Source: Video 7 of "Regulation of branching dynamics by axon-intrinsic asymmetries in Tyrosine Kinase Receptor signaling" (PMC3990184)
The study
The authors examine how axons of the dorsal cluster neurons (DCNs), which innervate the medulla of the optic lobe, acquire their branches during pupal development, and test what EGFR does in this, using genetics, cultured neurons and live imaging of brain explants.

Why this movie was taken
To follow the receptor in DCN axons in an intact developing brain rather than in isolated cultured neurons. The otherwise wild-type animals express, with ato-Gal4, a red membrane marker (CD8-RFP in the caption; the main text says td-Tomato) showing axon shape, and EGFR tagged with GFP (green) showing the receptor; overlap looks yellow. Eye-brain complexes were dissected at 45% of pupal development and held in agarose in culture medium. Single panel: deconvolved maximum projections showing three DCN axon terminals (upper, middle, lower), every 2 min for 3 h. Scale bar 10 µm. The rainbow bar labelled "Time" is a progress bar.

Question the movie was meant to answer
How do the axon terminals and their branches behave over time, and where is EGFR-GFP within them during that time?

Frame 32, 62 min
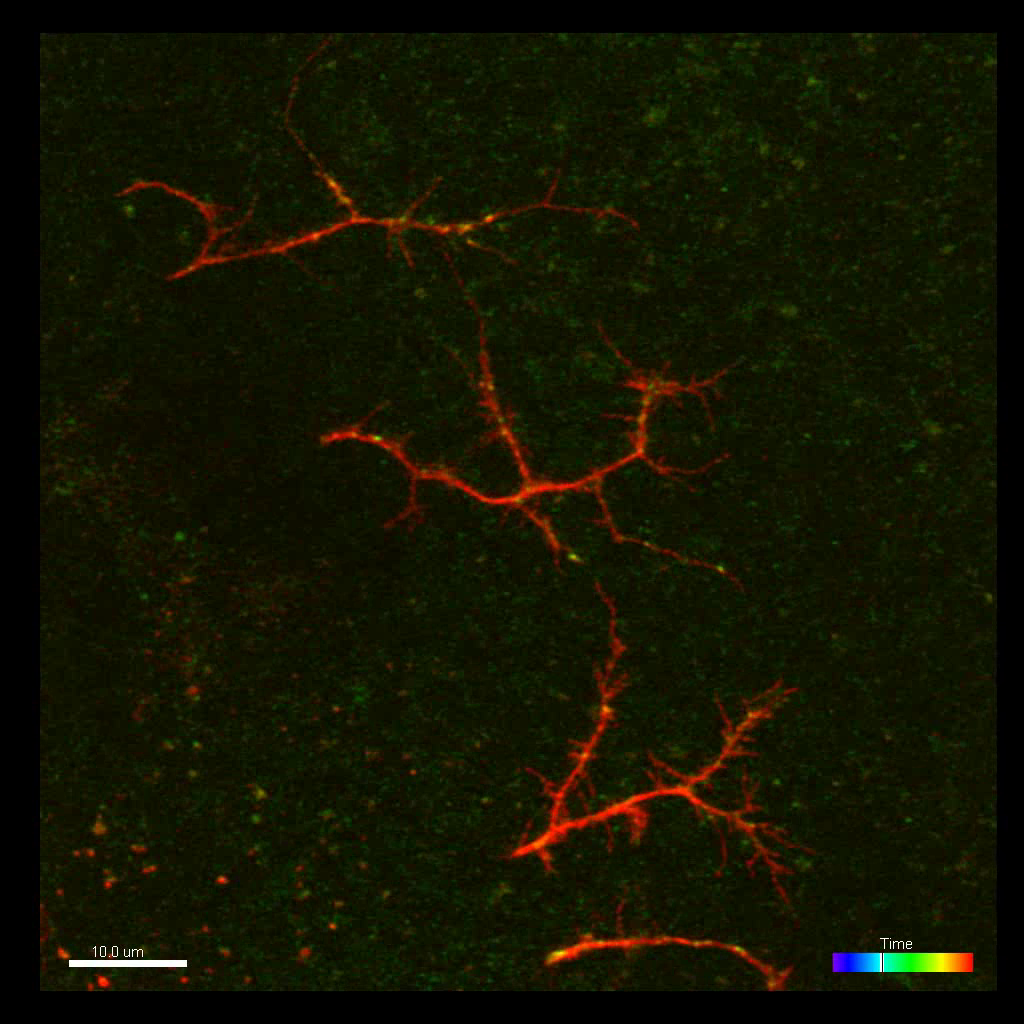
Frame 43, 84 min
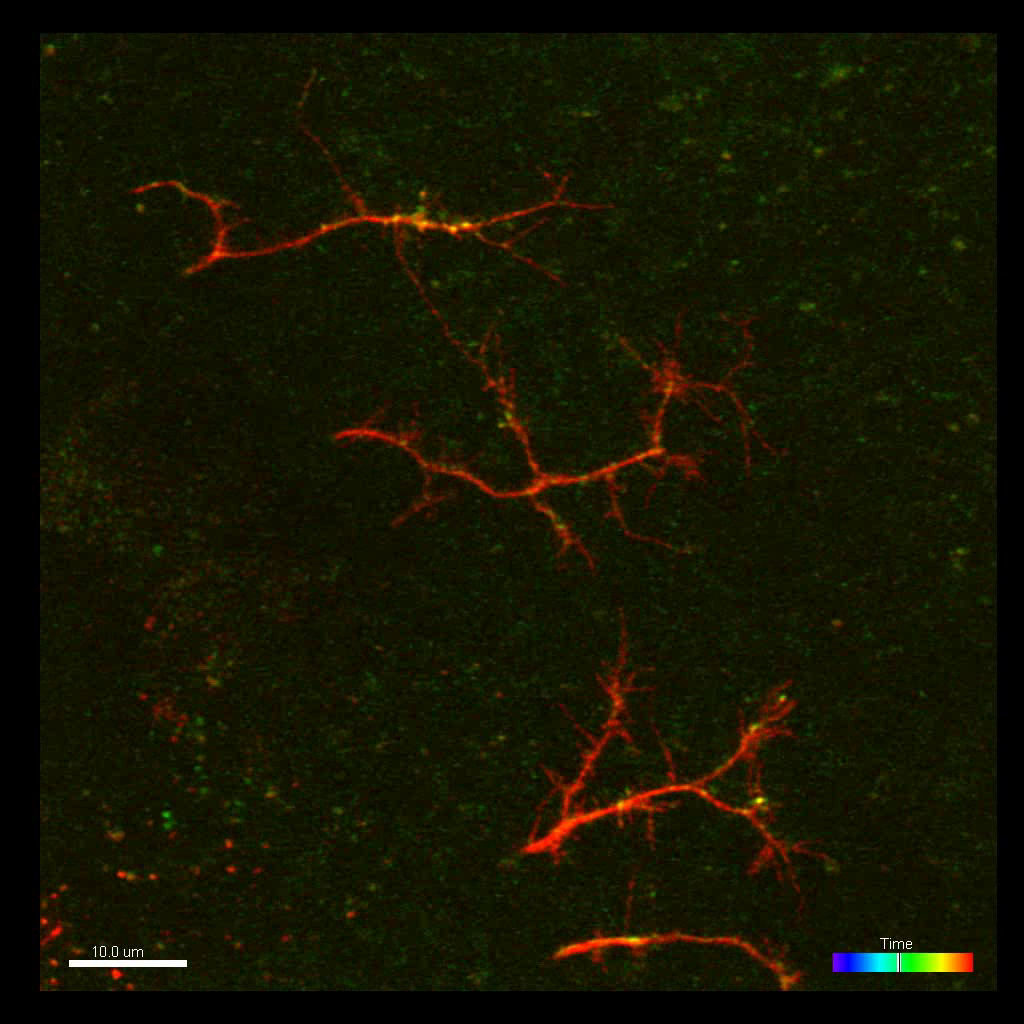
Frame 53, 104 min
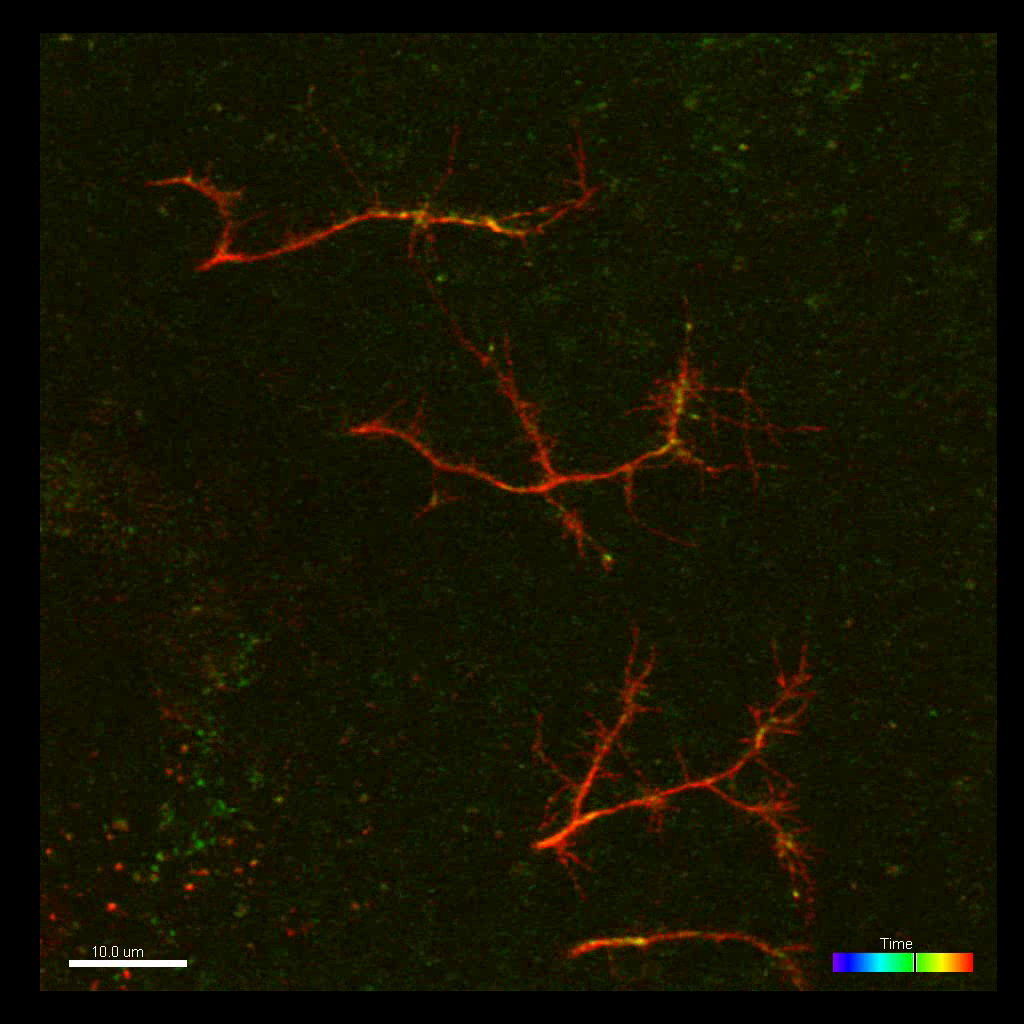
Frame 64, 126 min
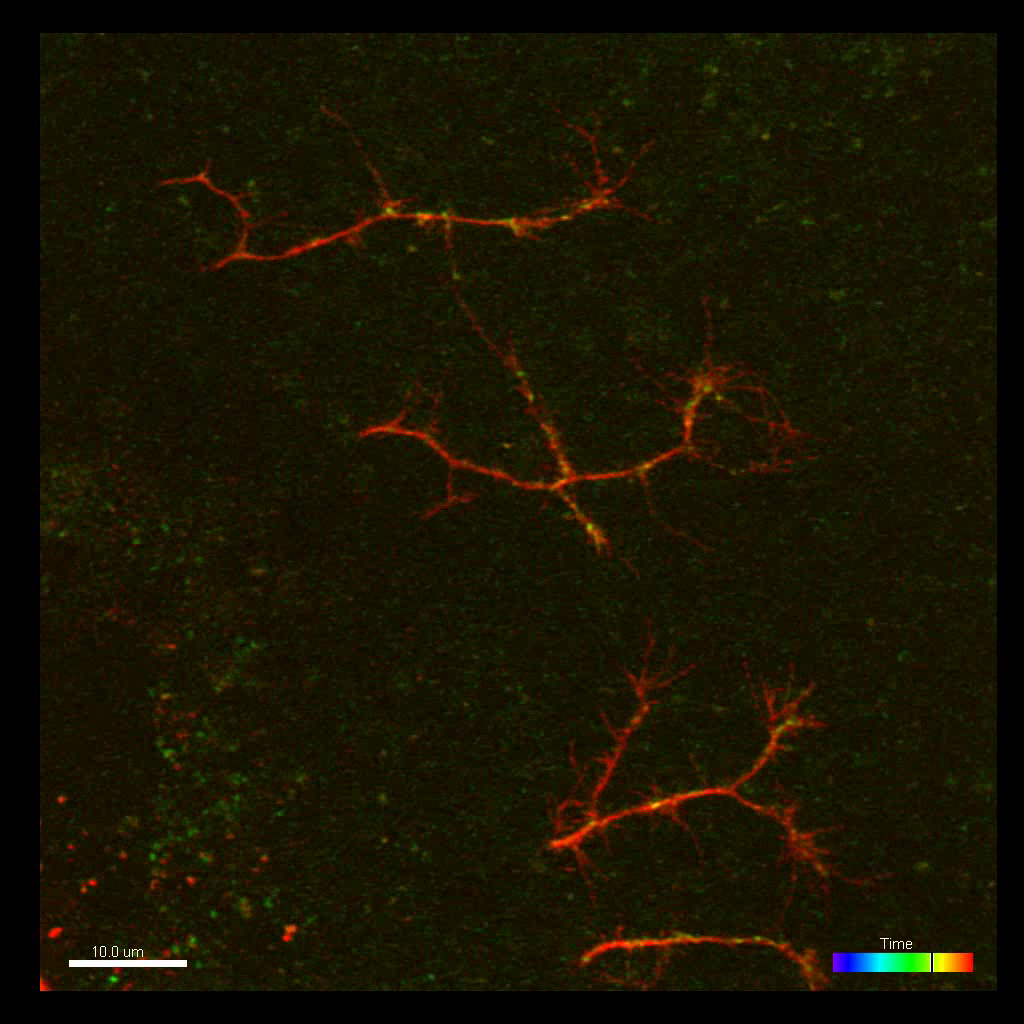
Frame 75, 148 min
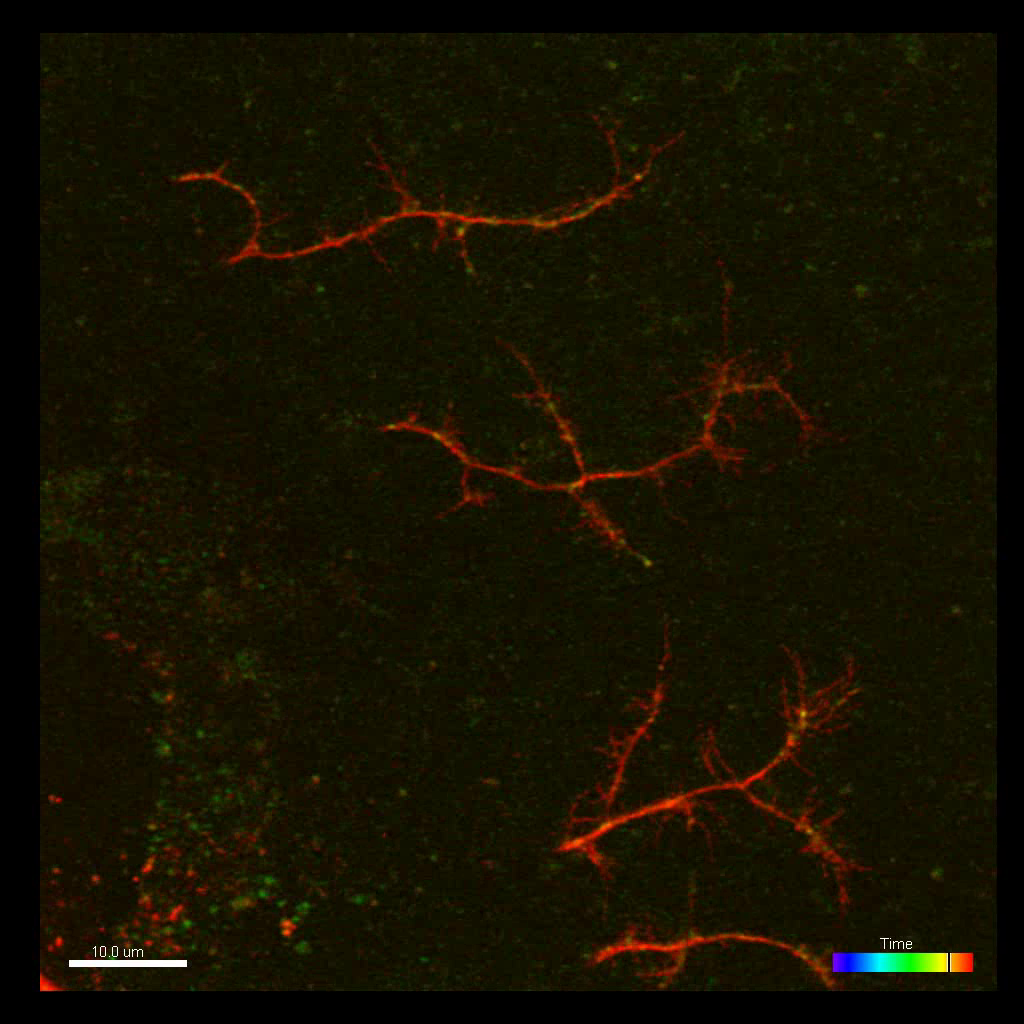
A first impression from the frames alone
EGFR-GFP may load onto a branch after it loses its partner and fade when contact returns. Seen: while the middle-lower link is thick (about 32-50 min), the descending branch shows only modest EGFR-GFP. From 60-66 min, as the link parts, receptor spots appear on the stub. They recur along it or at its tip for most of 86-158 min, then fade as a new strand forms at 176-180 min. The facing lower tip stays receptor-poor and keeps a long filopodium pointing into the gap. Inference: losing the neighbour could redirect receptor delivery or reduce its removal, or contact could trigger endocytosis or clearance. This would make receptor position a consequence of contact history rather than a cause of growth. Against a simple rule, the stub was still receptor-bearing during the brief 116-120 min strand.

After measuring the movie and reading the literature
Receptor filled one branch; contact link unproven
In a developing fly brain, one nerve branch was rich in a growth-signal receptor for much of 75 minutes and then dimmed, but the timing did not consistently follow when it touched or lost its neighbour.

The deciding test, many ruptures or a cut partner, cannot be done here. There is one clear rupture, one clear brief re-link and one late strand, so the contact idea is unsupported rather than disproved.

The movie follows neighbouring DCN axon terminals in a 45% pupal brain, with EGFR-GFP as moving spots. The first reader noticed that the middle terminal's descending branch becomes receptor-rich after its bridge to the lower terminal breaks, and fades when a strand re-forms.

The episode is real, in 1 branch. Stub GFP averages 14 while linked (20-60 min) and 22-23 at 84-98 and 122-158 min; tubes off the axon give 0-2.4. Relative to four segments of the same terminal, the green-to-red ratio rises from about 1 to 1.5-2.3 and returns to 0.9. It is the largest and longest swing of 7 segments, so this branch does stand out.

The timing does not give a contact rule. In the first, mostly unlinked 18 min the stub was as low as during contact (15.4 against 14.1). Rupture at 60-62 min brought bright spots, but mean signal fell to 10.6 for 20 min and rose at about 84. The highest epoch is the re-link at 116-120 min (26.4). Decline began by 160-174 min, before the clearest late strand (178 min); a faint strand at 158-160 is ambiguous. Only 1 of 2 partners loaded. At zero lag, 0 of 2 contact pairs is significant (two-sided p 0.57-0.71 and 0.33-0.80).

Two results lean the other way. A 24-min delay gives nominal one-sided p 0.02, but p 0.18 after allowing for the lag search. A plain correlation in the second pair is negative (rho -0.28), but neither series has independent frames.

The simplest account is uneven receptor traffic between branches. In 6 of 7 segments the relative ratio wanders more than shuffled frames would, though noise supplies much of the size. The source paper says this already: Figure 7 supplement 2D uses this terminal and branch at 0, 18 and 46 min, reporting a fall and slight recovery while its sister empties. The later loading is visible in Video 7 but I did not find it described. Give-and-take with the sister is unproven (rho -0.16, shift p 0.22).

Cause is untested: delivery, endocytosis and surface level cannot be read from a projection with 8-bit display values. Videos 1 and 5 cannot test the rule. The literature searches found no report of contact-timed EGFR loading; this movie gives little reason to expect one.

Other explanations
1. Contact history controls loading: about 11%, mostly as a delayed effect. For: spots within 0-6 min of rupture; most high frames are unlinked; nominal 24-min-lag p 0.02. Against: low level in the first, mostly unlinked epoch; no mean rise for about 24 min after 1 of 1 clear rupture; highest epoch is the 1 clear re-link; decline before the late strand; 1 of 2 partners loaded; lag-searched p 0.18.

2. Give-and-take between opposing sister branches: a possible sub-form of the best explanation, unproven. Fig 7 supp 2D describes it for this pair. Raw-G rho -0.16, shift p 0.22.

3. Bleaching, focus or display as the whole cause: about 5%. Red in the stub fell 91 to 55 and fell in all 7 segments, which inflates plain G/R; but raw stub GFP doubled from 62-82 to 84-98 min and the sister-relative ratio rose and fell. General dimming may add to the final fade.

4. Receptor tracks branch length: about 4%. In unlinked frames rho -0.05; length is rough, because the trace continues into the gap.

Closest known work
Nearest, opened: PMC3990184, the source. Same terminal and branch, same kind of event (receptor falling in one branch and changing in its sister). Left as new: only the later, longer episode in one branch and a negative, low-power test of contact.
PMC10472837 (opened, passages): later EGFR role in DCNs, suppressing autophagy and stabilising active zones; no contact-timed receptor movement in those passages.
PMC2959082 (abstract only): contact-dependent tiling and self-avoidance; other molecules.
PMC7067798 (abstract only): autophagy and filopodial kinetics in developing fly brains.
PMC7933413 (abstract only): EGFR signalling triggers retraction of ovarian granulosa filopodia; another tissue and the reverse causal direction.
My searches found no report of EGFR loading an axon branch after loss of a neighbour; they cover titles and abstracts of open papers only.

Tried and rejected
Tracked three terminals separately; traced paths each frame. Tried raw GFP, G/R, peak spot, sister ratios, off-axon tubes and a 115-px mask including tip spots, which still puts 116-120 highest but removes the dip at 100-114. Link thresholds 4-15 gave no significant effect. Plain Spearman for pair 2 (rho -0.28, nominal p 0.008) favours contact but ignores autocorrelation; shift tests on the thresholded link state were not significant. The 24-min lag was nominal only. Sister anticorrelation and stub length failed. My earlier statement that other branches change 2- to 3-fold is narrowed: frame shuffling alone gives at least 2-fold.

